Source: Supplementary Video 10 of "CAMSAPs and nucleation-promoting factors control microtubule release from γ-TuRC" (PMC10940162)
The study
The authors rebuild microtubule nucleation on glass from purified proteins, without cells. They ask how γ-tubulin-containing complexes (γ-TuC), which nucleate microtubules, work together with CAMSAPs (minus-end-binding proteins) and with nucleation-promoting factors.

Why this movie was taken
It shows examples of the assay with CAMSAP3 plus one factor per panel: top, 30 nM mCherry-CDK5RAP2; middle, 30 nM mCherry-CLASP2; bottom, 200 nM chTOG-mCherry. All contain 25 µM porcine tubulin (about 2% labelled), 80 mM KCl and 5 nM CAMSAP3. Yellow: γ-TuC, tagged with GCP3-GFP and fixed to the coverslip by an anti-GFP nanobody. Cyan: tubulin, with the mCherry factor in the same colour. Magenta: Alexa 647-labelled CAMSAP3. White arrows mark the site to follow. TIRF microscopy at 30 °C, one frame every 20 s for 10 min (31 frames); clock printed in each panel. Scale bars 2 µm.

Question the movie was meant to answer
With each factor present, what happens over time to the γ-TuC, the microtubule and the CAMSAP3 signal at the marked site?

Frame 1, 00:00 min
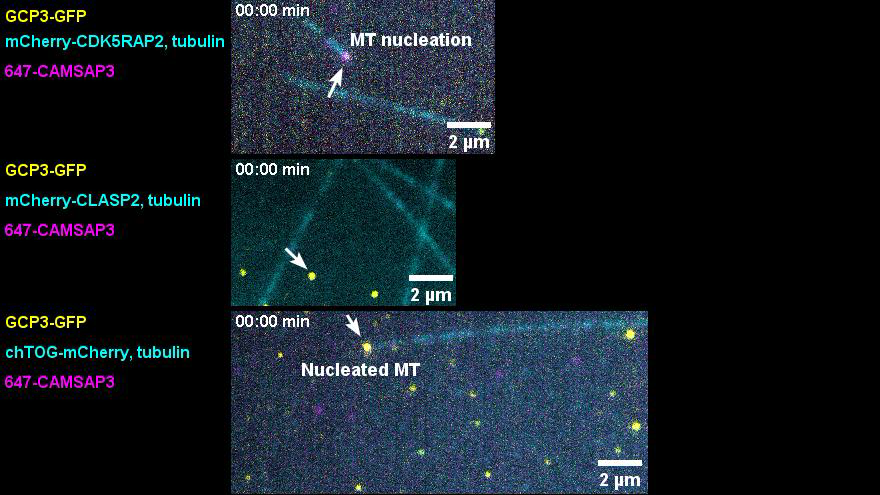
Each γ-TuC is a ring-shaped template, here held to the glass through GCP3-GFP. Its γ-tubulins line up αβ-tubulin so that a microtubule can start, and the ring then caps the minus end while the free plus end grows away. CAMSAP3 recognises exposed minus ends and the lattice just behind them, so a γ-TuC that covers the end should block its access. CAMSAP3 at an anchored γ-TuC would therefore suggest that the cap is incomplete or loosening. The experiment asks whether the factor present changes this contest: CDK5RAP2 binds and activates γ-TuC, whereas CLASP2 and chTOG bind tubulin or microtubules and promote early assembly.

The three sites start at different stages. With CDK5RAP2, a microtubule at least 3.5 µm long already extends from the marked site toward the edge of the field, so its nucleation and age are not seen. CAMSAP3 is concentrated at its anchored end, together with a faint GCP3-GFP signal. With CLASP2, the marked γ-TuC is idle: no microtubule or CAMSAP3 is evident there, although microtubules nearby show that the tubulin can polymerise. With chTOG, the γ-TuC already holds the end of a microtubule more than 10 µm long, without clear CAMSAP3, consistent with a capped minus end. Most other γ-TuCs there carry no microtubule, so nucleation is still rare.

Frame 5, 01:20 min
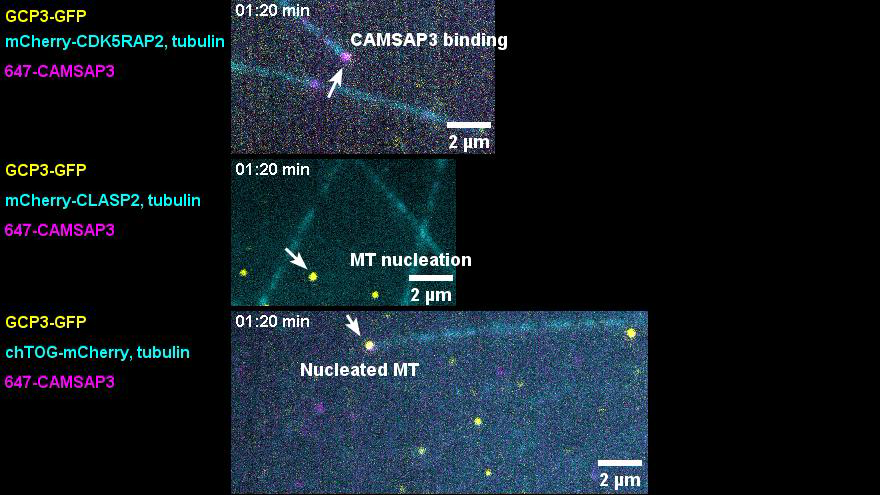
CAMSAP3 and γ-TuC share the anchored end of the CDK5RAP2 microtubule. CAMSAP3 stays there and becomes stronger, so it has a lasting hold. The GCP3-GFP signal is clearest at 00:20, when CAMSAP3 is weak, and recurs faintly at the same point afterwards, well above anything at isolated CAMSAP3 spots. CAMSAP3 is therefore present before the template is lost, probably because the cap leaves some minus-end lattice accessible. A neighbouring microtubule runs from another γ-TuC, and its free end advances by more than 2 µm within 40 s, consistent with plus-end growth. Isolated CAMSAP3 spots on the lattice are brief and probably reflect weak binding, unlike the persistent end signal.

With CLASP2, the authors mark nucleation from 01:00, but no microtubule is clearly resolved at the γ-TuC; any new polymer is probably too short or dimly labelled to stand out. A background microtubule disappears between 01:00 and 01:20, probably by catastrophe, though it could have left the TIRF layer.

With chTOG, the γ-TuC still holds its microtubule. A faint CAMSAP3 signal may now overlap it, an early hint that the minus end is becoming accessible, but it needs to persist.

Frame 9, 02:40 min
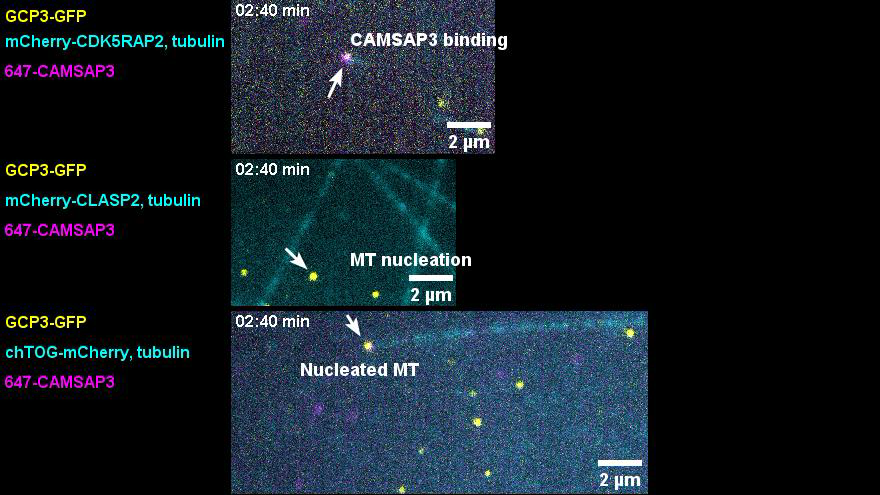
With CDK5RAP2, the marked microtubule loses its visible lattice between 02:00 and 02:20, while CAMSAP3 and a recurring GCP3-GFP signal stay at the anchored end. At least 3.5 µm goes within one 20 s interval, which fits plus-end catastrophe and rapid shrinkage, though detachment is not excluded. CAMSAP3 probably holds a stub too short to resolve, since it binds lattice and minus ends rather than free tubulin. By 02:40 a short, faint tubulin/CDK5RAP2 signal projects from the same spot in a new direction. It could be regrowth from a preserved stub or a new start by the γ-TuC still there. The neighbouring microtubule shows that γ-TuC can do the second: its lattice vanishes between 01:40 and 02:00, its γ-TuC remains on the glass, and about 2 µm of polymer extends from that γ-TuC again by 02:40, with no clear CAMSAP3 there.

With CLASP2, another microtubule enters the field, so polymerisation continues, but the marked γ-TuC shows no resolvable microtubule or CAMSAP3.

With chTOG, the microtubule stays anchored. The faint CAMSAP3 overlap weakens and returns, so the early hint of an accessible minus end remains unconfirmed.

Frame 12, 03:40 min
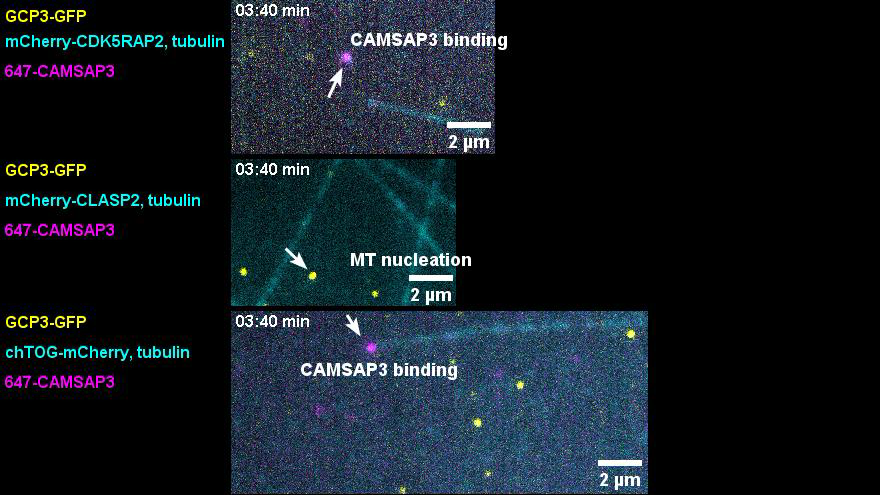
With chTOG, the microtubule's minus end passes from γ-TuC to CAMSAP3. The GCP3-GFP signal drops out between 02:40 and 03:00 as CAMSAP3 appears; CAMSAP3 dims at 03:20, then becomes bright by 03:40, supporting the earlier hint that the cap was loosening. CAMSAP3 is probably binding newly exposed minus-end lattice as γ-TuC is lost. GCP3 loss alone would be weak evidence, because a γ-TuC without a microtubule disappears in the same 20 s and several did so earlier; bleaching or surface detachment remains possible. The microtubule does not drift off, so something, perhaps CAMSAP3 or the lattice sticking to the glass, still tethers it.

With CDK5RAP2, the site supports a full new outgrowth: the microtubule reaches about 2.4 µm by 03:00 and just over 4 µm by 03:20, then disappears by 03:40, fitting another catastrophe. CAMSAP3 outlasts this second cycle. GCP3 is distinct there at 03:00 and faint afterwards, so a CAMSAP3-held stub and a repeatedly nucleating γ-TuC both fit. The neighbouring γ-TuC's new microtubule lengthens at about 3 µm/min, without a lasting CAMSAP3 signal at its base.

With CLASP2, the marked γ-TuC keeps its GCP3 signal without resolvable polymer or CAMSAP3.

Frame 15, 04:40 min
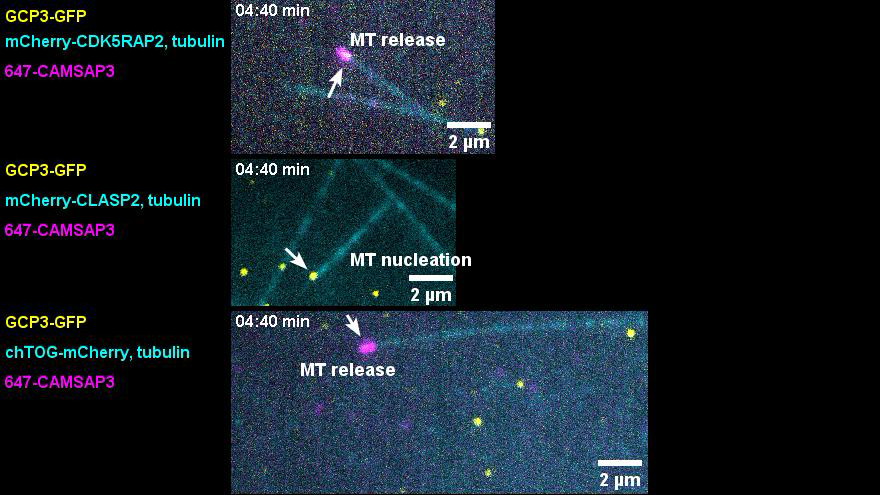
CAMSAP3 is now building a patch at two minus ends, while CLASP2's γ-TuC finally grows a capped microtubule. With chTOG, the CAMSAP3 spot brightens and stretches by 04:20 along the microtubule axis, its outer edge shifting about 0.4 µm past the former γ-TuC position while its inner edge stays put. This fits slow minus-end growth, with CAMSAP3 retained on new lattice and release meaning uncoupling from γ-TuC rather than from the glass. Sliding is not excluded.

With CDK5RAP2, the site supports a third outgrowth, about 5 µm by 04:40, when the authors label release. In that frame the CAMSAP3 patch lengthens away from the plus end, to about 1 µm, and the probable GCP3 signal stays at the original site, now on the patch's plus-end side. The minus end thus seems to be growing past a γ-TuC that remains on the glass; one frame keeps this provisional.

With CLASP2, polymer is absent at 04:00, about 3 µm long at 04:20 and 5 µm at 04:40. The first jump outpaces later growth, so part may have grown above the TIRF layer. Visible outgrowth thus starts well after the 01:00 label. GCP3 persists without CAMSAP3, consistent with a capped minus end.

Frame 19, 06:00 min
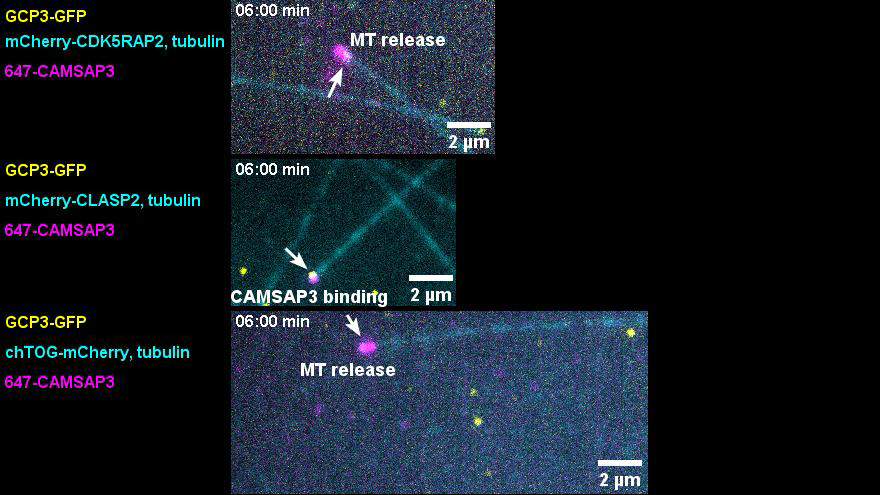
With CLASP2, CAMSAP3 joins a γ-TuC that still holds its microtubule, so binding does not require prior γ-TuC loss. A faint CAMSAP3 signal at 05:20–05:40 becomes distinct by 06:00, about a minute after outgrowth became visible, while GCP3 persists and the microtubule grows beyond 7 µm. Probably the cap is incomplete or loosening, exposing a little minus-end lattice. CAMSAP3 sits slightly away from the plus-end side, which could mean new minus-end polymer, but channel misalignment could explain so small an offset.

With CDK5RAP2, the third outgrowth persists and the CAMSAP3 patch extends slightly farther from the plus end. A compact signal, probably GCP3 at the fixed γ-TuC, keeps its place at the patch's plus-end side, strengthening the case for slow minus-end growth past the template; clustered CDK5RAP2 could add to it.

With chTOG, CAMSAP3 stays bright and the microtubule stays tethered, but the patch barely lengthens, suggesting that minus-end growth has slowed or paused. No GCP3 signal returns. A γ-TuC without a microtubule also vanishes from this field after 05:00 and another dims with CLASP2, so GCP3 loss alone is weak evidence of release; bleaching or surface detachment could cause it.

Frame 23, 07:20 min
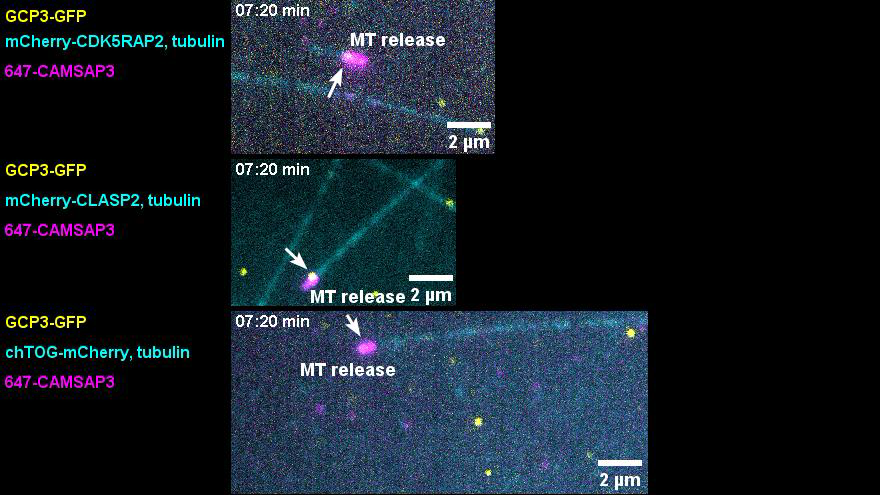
With CLASP2, the microtubule's minus end now grows past a γ-TuC that stays on the glass, the clearest uncoupling so far. GCP3 remains bright and fixed while CAMSAP3 stretches to the side opposite the plus end, along the microtubule axis, reaching about half a micrometre by 07:20. The authors label release from 07:00. This progressive extension makes channel misalignment an unlikely explanation for the earlier offset. Probably tubulin adds slowly at the freed minus end and CAMSAP3 is retained on that new lattice; sliding past the γ-TuC remains possible.

With CDK5RAP2, the third outgrowth disappears between 06:40 and 07:00, but CAMSAP3 again survives, now as a patch of about 1.2 µm that must mark preserved lattice. At 07:00 the patch has swung round to the opposite side of the probable GCP3 signal, which has not moved, and faint polymer already projects from the other side, reaching about 2 µm by 07:20. The released stub has therefore probably pivoted about the γ-TuC site and regrown its plus end, since polymer emerges from the same end of the patch as before.

With chTOG, CAMSAP3 and its tethered microtubule barely change, consistent with a stabilised, slow or paused minus end.

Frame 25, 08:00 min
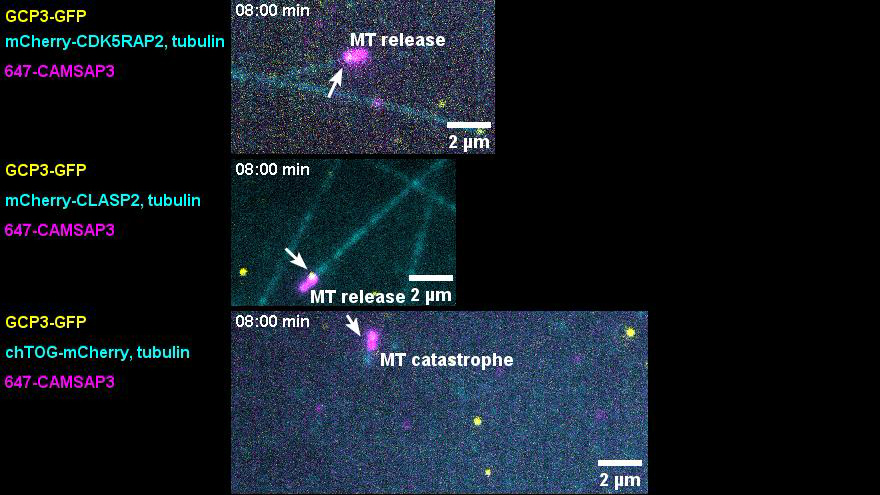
With chTOG, the released microtubule undergoes catastrophe, but its CAMSAP3-coated minus-end segment survives. The far end has probably begun retracting by 07:40, and by 08:00 roughly 10 µm of lattice is gone, at least about 28 µm/min, a speed that fits plus-end depolymerisation. The remaining CAMSAP3 patch, about 1 µm long, swings by more than 90°, with a short tubulin signal at the end nearest the former γ-TuC position. This free rotation suggests that the long lattice had helped hold its orientation and that the stub is loosely tethered near that point, although no GCP3 is seen there. CAMSAP3 probably stabilises this segment, making it a possible seed; in other work a CAMSAP3 fragment slowed depolymerisation about 20-fold (PMC9998277).

With CDK5RAP2, the preserved stub pivots twice more about the fixed, probable GCP3 signal. At 07:40 the patch points back the other way with only about 1 µm of polymer at its plus end; at 08:00 it has swung again and nearly 4 µm is visible. So large a gain in 20 s suggests that part of the lattice lay above the TIRF layer at 07:40.

With CLASP2, CAMSAP3 extends another 0.2–0.3 µm beyond the fixed γ-TuC, continuing slow apparent minus-end growth while the plus-end-side lattice remains intact.

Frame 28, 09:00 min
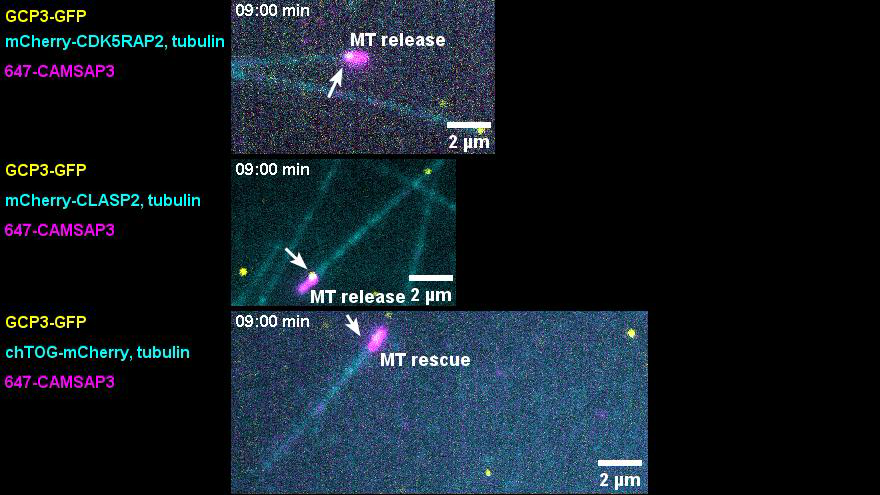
With chTOG, the CAMSAP3-coated stub proves to be a working seed. The microtubule regrows from it by 08:20, the rescue the authors label, reaching about 3.5 µm then and roughly 7 µm by 09:00. This outgrowth, averaging about 5–6 µm/min after 08:20, fits plus-end assembly, probably sped up by chTOG, a known microtubule polymerase. The stub first swings into a new orientation, then holds it as the lattice lengthens. The CAMSAP3 patch also extends about 0.3 µm on the opposite side while its inner edge stays put, so slow minus-end growth has probably resumed. A separate CAMSAP3 spot along the new lattice was already there before it arrived, so it is not a tip signal.

With CDK5RAP2, the plus-end outgrowth persists and exceeds 5 µm, strengthening the case for a swivelled, reusable seed.

With CLASP2, CAMSAP3 lengthens only slightly beyond the fixed γ-TuC; the microtubule remains stable.

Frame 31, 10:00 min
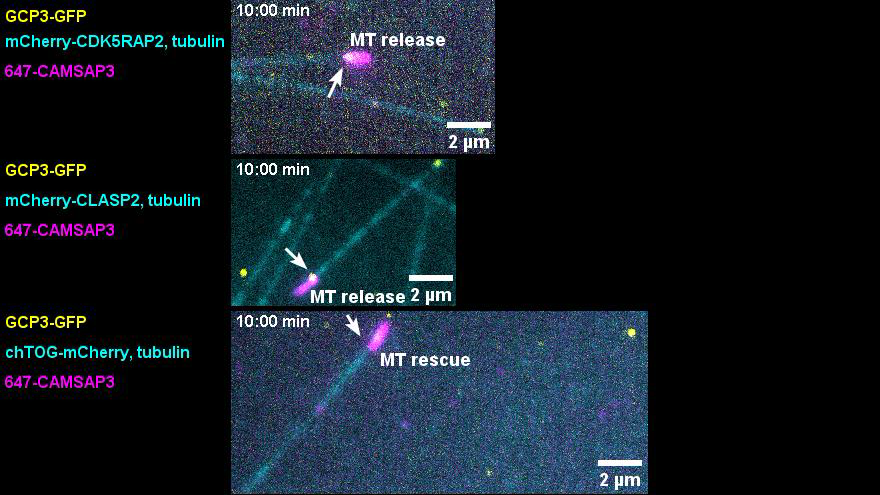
CAMSAP3-bound microtubules remain stable and anchored through the final minute. With chTOG, the rescued microtubule grows on and reaches the edge of the field by about 09:20, so its plus-end speed can no longer be measured. Its CAMSAP3 patch lengthens by less than 0.2 µm, consistent with slow or paused minus-end growth.

With CLASP2, CAMSAP3 extends only 0.1–0.2 µm farther past the fixed γ-TuC, and the lattice stays intact. On a neighbouring microtubule, a bright segment appears by 09:20 and stays put; it could be a CLASP2 cluster or overlapping polymer, which their shared channel cannot distinguish.

With CDK5RAP2, patch and outgrowth barely change. The probable GCP3 signal still sits at the original site, on the patch's plus-end side. It dims at 09:40 and returns by 10:00, much as other γ-TuCs in this field flicker. The γ-TuC therefore probably remains on the glass beside the lattice it released and may help hold it there.

Across these single examples, CAMSAP3 can follow γ-TuC loss or join while γ-TuC remains, and the ends it occupies survive catastrophe in two sites.

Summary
Γ-TuC templates a microtubule and caps its minus end, while CAMSAP3 binds minus-end lattice once it is accessible. With CLASP2, γ-TuC shows clear outgrowth only from 04:20. CAMSAP3 joins faintly at 05:20 and distinctly by 06:00, then extends about 1 µm beyond the fixed γ-TuC by 10:00. This fits minus-end growth that leaves the template behind, with CAMSAP3 retained on new lattice, as reported for CAMSAP-driven uncapping (PMC10450741).

With chTOG, GCP3 signal disappears between 02:40 and 03:00 and CAMSAP3 becomes bright by 03:40. Most of the long microtubule depolymerises by 08:00, but the CAMSAP3-coated stub swivels and supports regrowth from 08:20.

With CDK5RAP2, CAMSAP3 shares the anchored end with a recurring GCP3 signal from the start and outlasts losses of visible lattice at about 02:20, 03:40 and 07:00. Polymer reappears at the same site each time. From 04:40 the CAMSAP3 patch extends past the probable γ-TuC, and at 07:00–08:00 the stub pivots about it. The last regrowth probably comes from a CAMSAP3-preserved stub; the first two could also be new nucleation by the γ-TuC.

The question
The movie answers largely, as single examples. CLASP2 gives the clearest sequence: γ-TuC alone (00:00–04:00), capped outgrowth (04:20–04:40), CAMSAP3 joining (05:20–06:00), then CAMSAP3-bound lattice extending past a retained γ-TuC (07:00–10:00). CDK5RAP2 probably shows the same end state, with CAMSAP3 and γ-TuC together (00:00–04:20), then the patch extending past the fixed site (from 04:40); nucleation precedes the movie and GCP3 is weak. With chTOG, CAMSAP3 replaces the GCP3 signal (02:40–03:40), then the microtubule undergoes catastrophe (08:00) and rescue (08:20). Empty γ-TuCs also vanish in the chTOG field, so bleaching or detachment could mimic part of that step, and sliding could mimic minus-end growth. One site per factor cannot compare the factors. Companion movies limit the causal reading: chTOG without CAMSAP also shows a microtubule released by minus-end growth, and CAMSAP3 can bind with each factor without release.

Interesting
First, CAMSAP3-bound stubs regrow after lattice loss, most clearly with chTOG and, after release, with CDK5RAP2. A released minus end could thus multiply γ-TuC output without new nucleation. However, a neighbouring γ-TuC without clear CAMSAP3 also regrows a microtubule at 02:40, so regrowth at one spot does not by itself prove a preserved stub. Confidence is fairly high for reuse after release, low before it, and moderate for CAMSAP3 being the cause. Test by comparing regrowth with and without CAMSAP3 and after washing it out, using brighter tubulin.

Second, CAMSAP3 shares the site with γ-TuC before clear extension, for under a minute to about a minute with CLASP2 and for more than four minutes with CDK5RAP2. The cap may be incomplete or open gradually. Confidence is high for overlap at TIRF resolution with CLASP2, moderate with CDK5RAP2, low for mechanism. Test with faster two-colour single-molecule imaging and cryo-electron tomography of CAMSAP3-bound ends.

Third, the stubs pivot after losing their long lattices yet stay in place. With CDK5RAP2 they turn about the probable GCP3 signal, so the γ-TuC may remain as a flexible tether beside the released end. With chTOG the stub turns near the former γ-TuC position with no GCP3 visible, so an unlabelled or bleached γ-TuC, CAMSAP3 or the surface could hold it. Confidence is high for pivoting, moderate to low for the tether. Test by varying surface passivation, cleaving the GCP3 anchor and tracking γ-TuC with a photostable label.

